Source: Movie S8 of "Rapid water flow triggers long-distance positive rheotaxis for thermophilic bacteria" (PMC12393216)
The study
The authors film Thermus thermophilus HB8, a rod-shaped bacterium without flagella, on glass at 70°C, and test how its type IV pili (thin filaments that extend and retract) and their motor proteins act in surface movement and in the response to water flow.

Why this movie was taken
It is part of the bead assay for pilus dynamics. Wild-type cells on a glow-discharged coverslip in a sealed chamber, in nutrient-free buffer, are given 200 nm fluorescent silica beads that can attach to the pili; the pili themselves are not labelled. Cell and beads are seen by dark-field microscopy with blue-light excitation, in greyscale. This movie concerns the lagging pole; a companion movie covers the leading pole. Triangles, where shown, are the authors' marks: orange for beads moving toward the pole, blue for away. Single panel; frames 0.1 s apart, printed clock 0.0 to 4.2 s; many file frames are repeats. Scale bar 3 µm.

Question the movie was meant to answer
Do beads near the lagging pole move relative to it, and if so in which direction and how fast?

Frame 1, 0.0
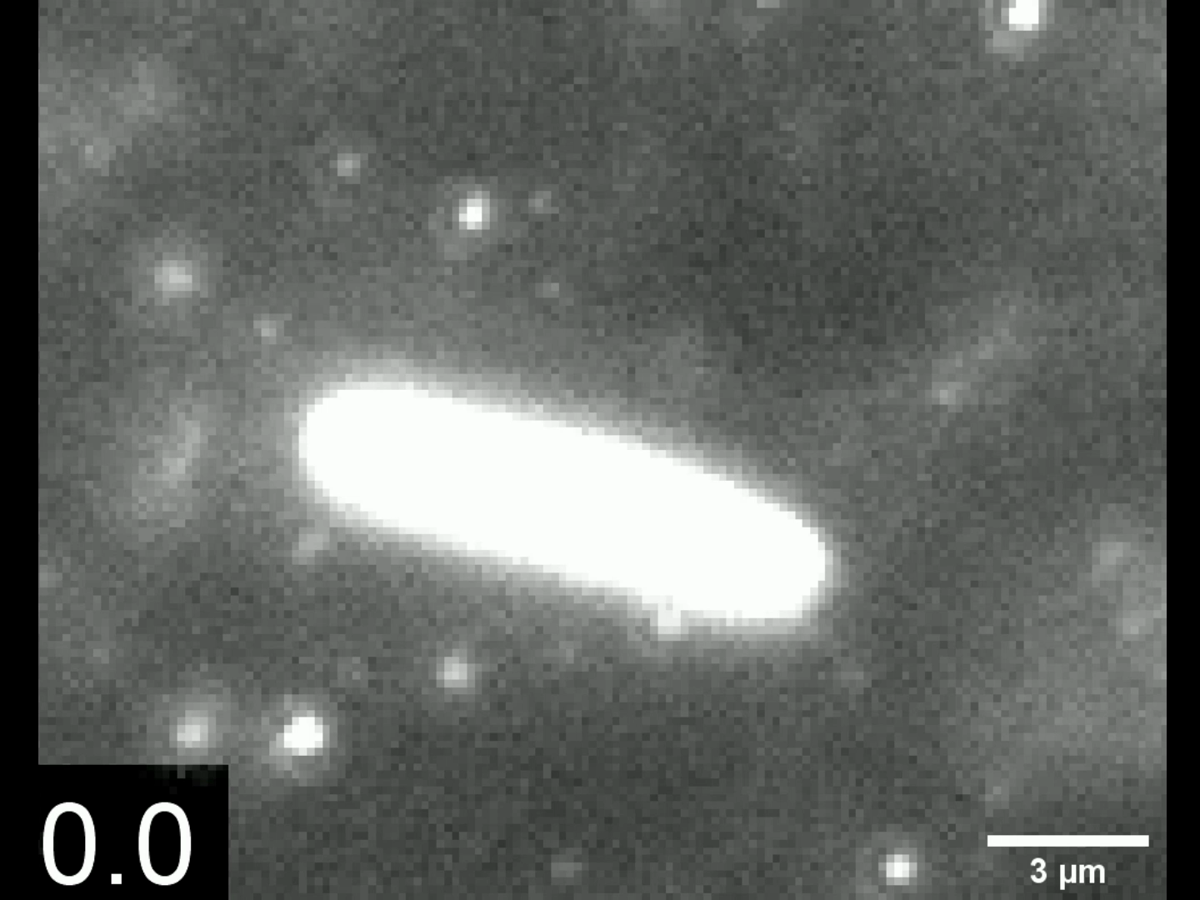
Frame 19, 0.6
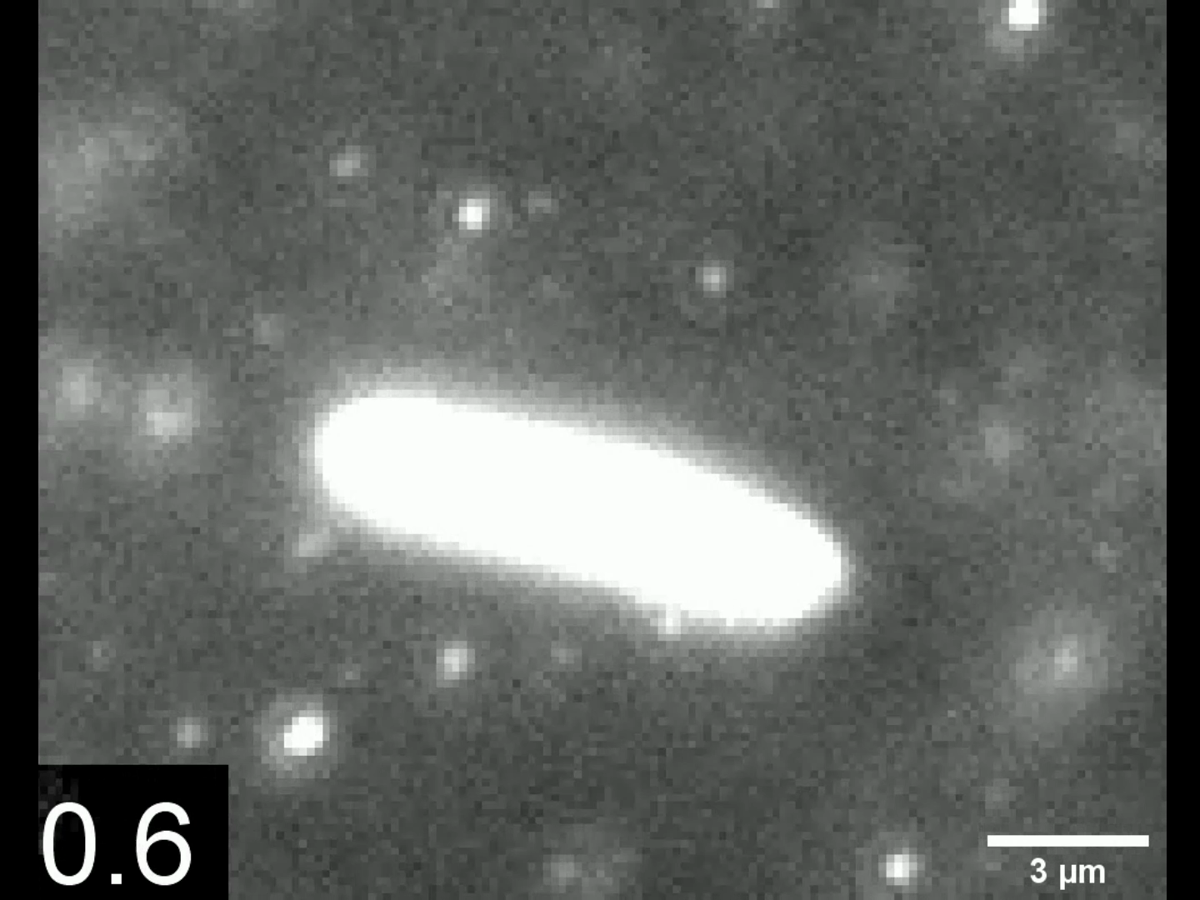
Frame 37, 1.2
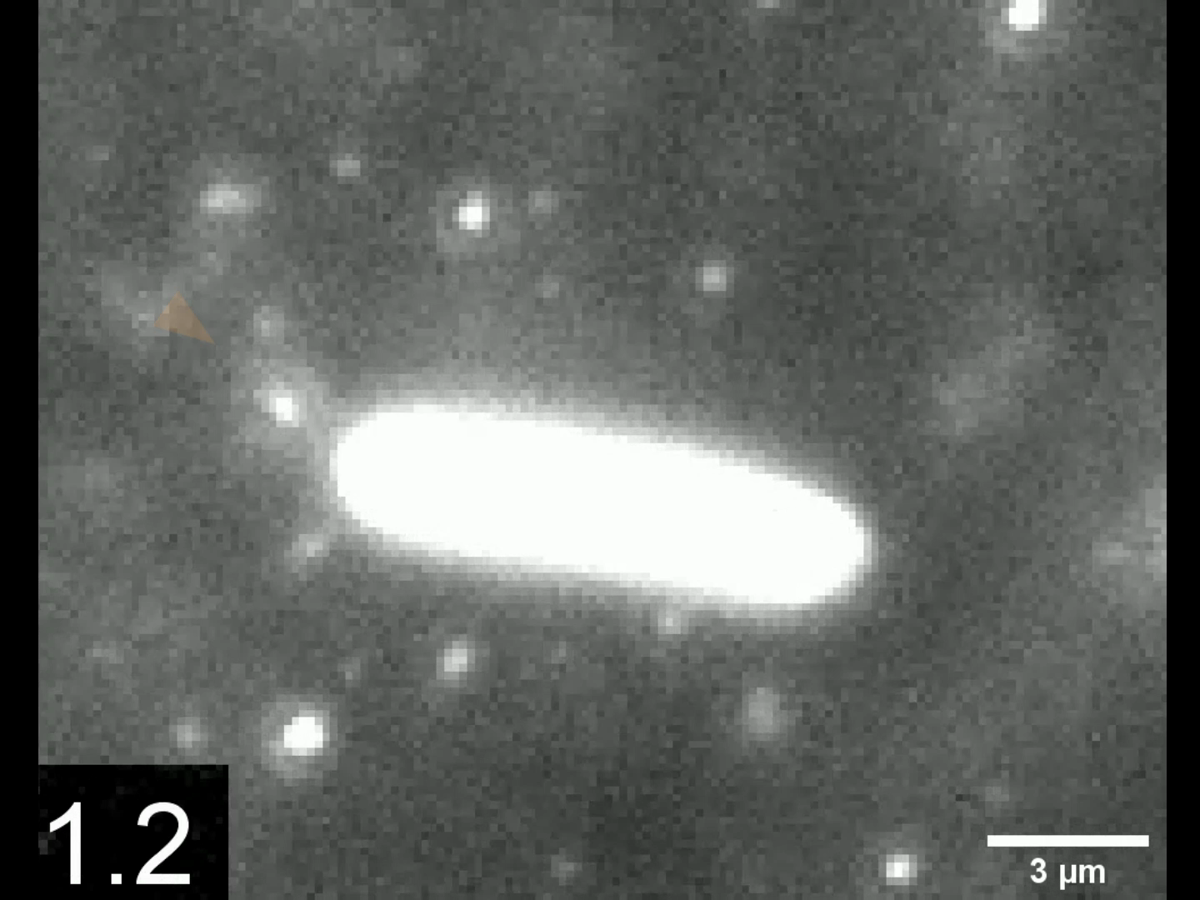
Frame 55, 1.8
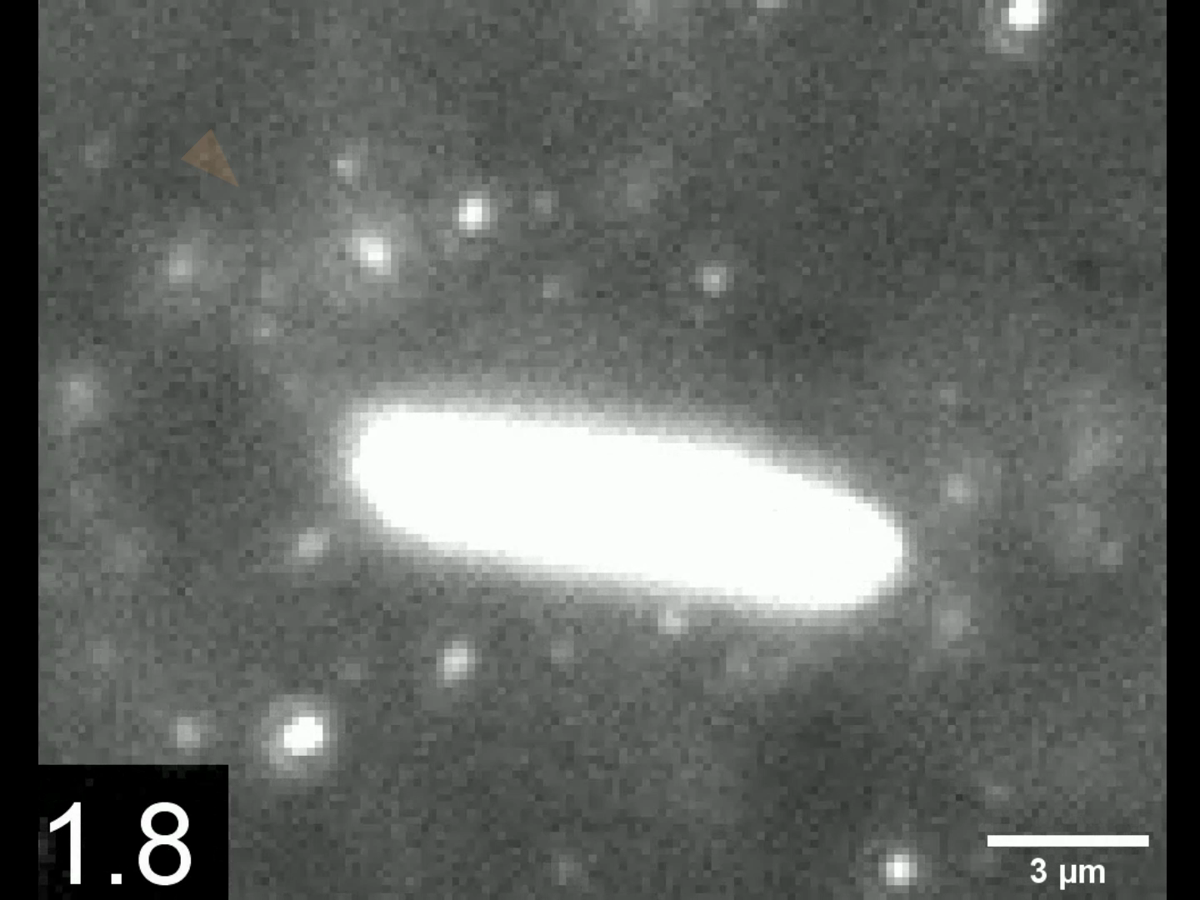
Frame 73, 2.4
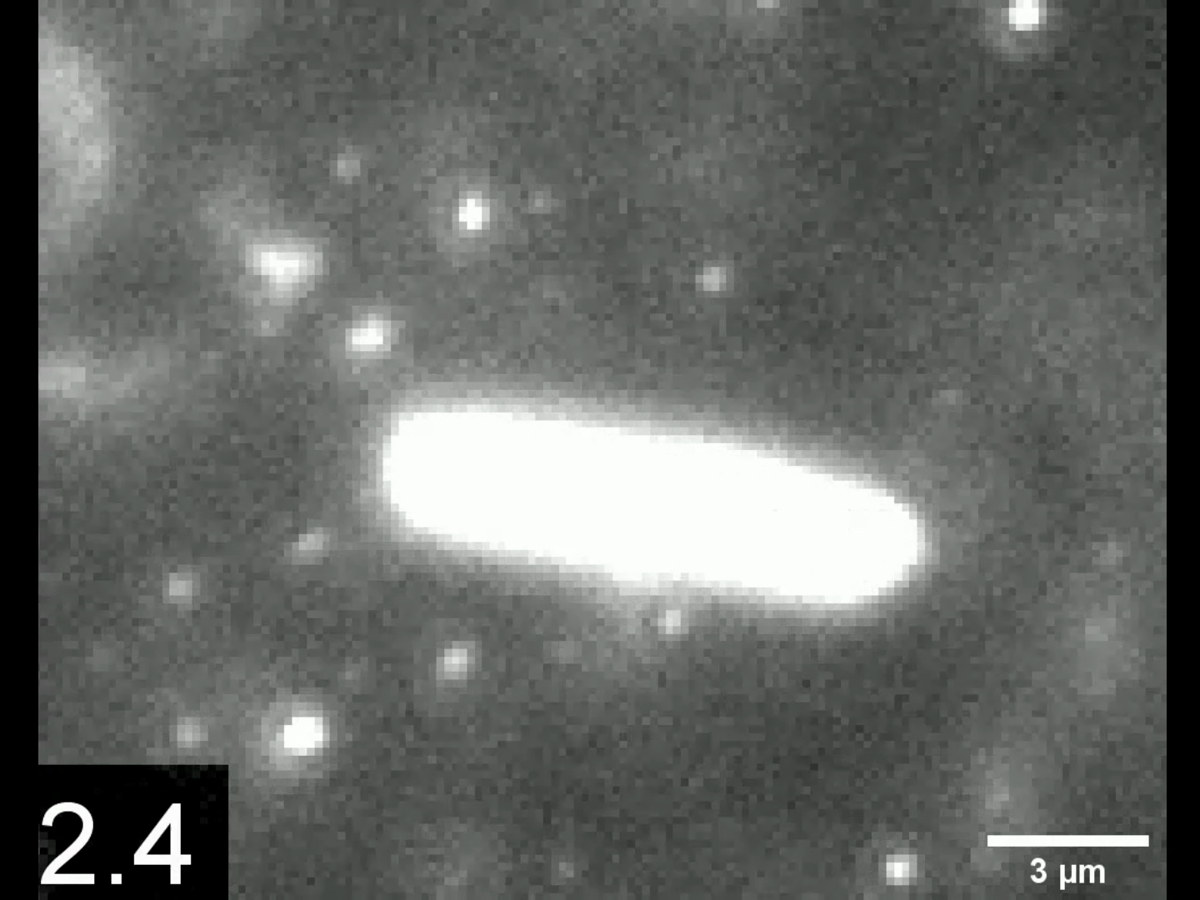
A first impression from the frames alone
Beads form a curved string reaching the lagging pole, and its two ends move together. At clock 1.3–1.4 several beads lie on one curved line from the lagging-pole shoulder outward. The inner end is the first captured bead and the outer end is probably the bead the authors mark next. By eye the two ends stay about 3.8–4 µm apart from 1.2 to 1.5, and both shift roughly 0.8–1 µm in a similar direction. Independent free beads should change separation by about a micrometre per frame. Inference: several beads may decorate one pilus or bundle and be reeled in one after another, so the two captures would not be independent events. The middle of the string could instead be the streak of a fast free bead, and the outer bead's identity at 1.2 is uncertain.

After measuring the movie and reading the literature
A brief chance line-up of beads
In one movie of one cell, several tiny beads lined up in a curve behind a gliding bacterium for two frames, but the line broke apart at once, and nothing measured requires its two ends to have been joined.

When Thermus thermophilus reels in a pilus, a bead stuck to it is carried to the cell pole. The first reader saw beads lined up behind the lagging pole and asked whether one pilus carried them all, making two captures one event. What would settle this, labelled pili or shorter exposures, cannot be done here, and there is one event in one cell.

The line is real: at 1.3 and 1.4, two of four time points, it runs about 4 µm from the pole shoulder to the bead the authors mark next. Its ends stay 3.7-4.1 µm apart over 1.2-1.5 and shift in a similar direction. But they were 5.33 µm apart at 1.0. At 1.1 both are streaks and the separation could be anything from 4.0 to 5.3 µm. From 1.3 the inner bead is against the cell, while the outer one approaches at about 2.3 µm/s for over a second more, within the single-bead retraction speeds in the paper's Fig. 4D.

The middle is best read as coincidence. One dot is a bead stuck to the glass, there through the movie, brightening as something passes. The passing material then moves outward, away from the pole, while the inner bead stays docked and the outer comes in. Its brightness suggests one or two free beads smeared by the exposure. Other brief bead lines form at 2.2 and at 3.8-4.0, the latter away from the pole.

The reader's test was against free beads, and it is right as far as it goes: free beads would hold this separation in 1-6% of trials. But one bead is docking and the other is slowly reeled. Under independence with the outer bead's own later steps, the steadiness appears in about 72% of trials; with modelled retraction, in 17-94% depending on jitter. The step correlation of 0.48 is reached by chance in 23-33%. So independence is enough, not proven. Pairs tracked elsewhere hold separation less often, which leans mildly the other way.

No such string was seen in two other movies, by eye and at leading poles only; automatic detectors failed their positive control. The nearest paper, using this assay in a thermophilic cyanobacterium, did not detect bead-covered filaments and proposes tip binding. The source figure with lagging-pole speeds, S10, could not be opened.

Still open: both beads dock on the same shoulder, so the two end beads alone might share one slack filament. I put that at 8%.

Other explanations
1. One pilus or bundle carrying several beads, including the middle ones (about 5%). For: smooth curve, common shoulder, WT filaments of several µm exist (Fig. 3). Against: 2-frame life, middle moves outward while the outer end moves inward.
2. Only the two end beads share one slack filament or bundle (about 8%). For: common shoulder, positive correlation at 1.2-1.5 (0.48). Against: separation falls 5.33 to 4.07 µm over 1.0-1.2; the outer bead keeps coming for more than 1 s after the inner stops. Slack could absorb both, so it is not excluded.
3. The whole string is one fast bead's streak (under 2%): both ends are tracked as separate beads before and after. For the middle alone a streak is possible, but its flux at 1.4-1.6 (436-518) is about twice that of the outer bead (190-233) or the lone blob at 1.7 (247), so two beads or a focus or halo effect is as likely; masks were hand-drawn.
4. Both ends diffuse freely (about 2%): free 200 nm beads at 70°C should step 1.58 µm rms and keep this range in 1% of trials, 6% at a quarter of that diffusion; the outer bead steps 0.54 µm rms. The first reader was right that such beads would not do this.

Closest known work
Nearest, opened: PMC9090330, Thermosynechococcus: 200 nm beads reeled to the poles at 1.59 µm/s. It states that filaments covered by beads were not detected and suggests beads bind only a specific part, most likely the tip. Same assay; differs in species and bead chemistry (polystyrene sulfate, not silica).
PMC12024867 (opened), review on thermophile pili: repeats the 1 and 3 µm/s speeds and infers cooperating filaments from cell speed; the passages returned do not mention bead strings.
PMC12393216 (opened), source: single-bead retraction.
PMC7203116 (abstract only): two kinds of T. thermophilus pilus; not about beads.
Searches for several beads on one pilus or sequential capture returned nothing reporting it; the Synechocystis bead paper (PNAS 2017) was not found. Left as new: nothing established; only the untested two-beads-on-one-filament idea.

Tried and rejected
First version of this report gave 5.31 µm at 1.1 and a cosine of -0.68 into 1.2 as evidence; a check shows both depend on which end of each streak is picked (4.04-5.31 µm; -0.68 to 1.0), so they are withdrawn, and only the 1.0 value (5.33 µm) is kept. The single simulated 60% was replaced by the full jitter range (17-94%). Pair windows among automatic tracks as a null: too few in S8, tracks include briefly stuck beads and possibly the authors' triangles, steps capped at 1.6 µm. Scale in a check was wrong for S9 and was replaced in a check. Elongated-blob detection was swamped by image borders. Chain and ridge detectors missed the known S8 string and were discarded; a check printed no numbers and was repeated.

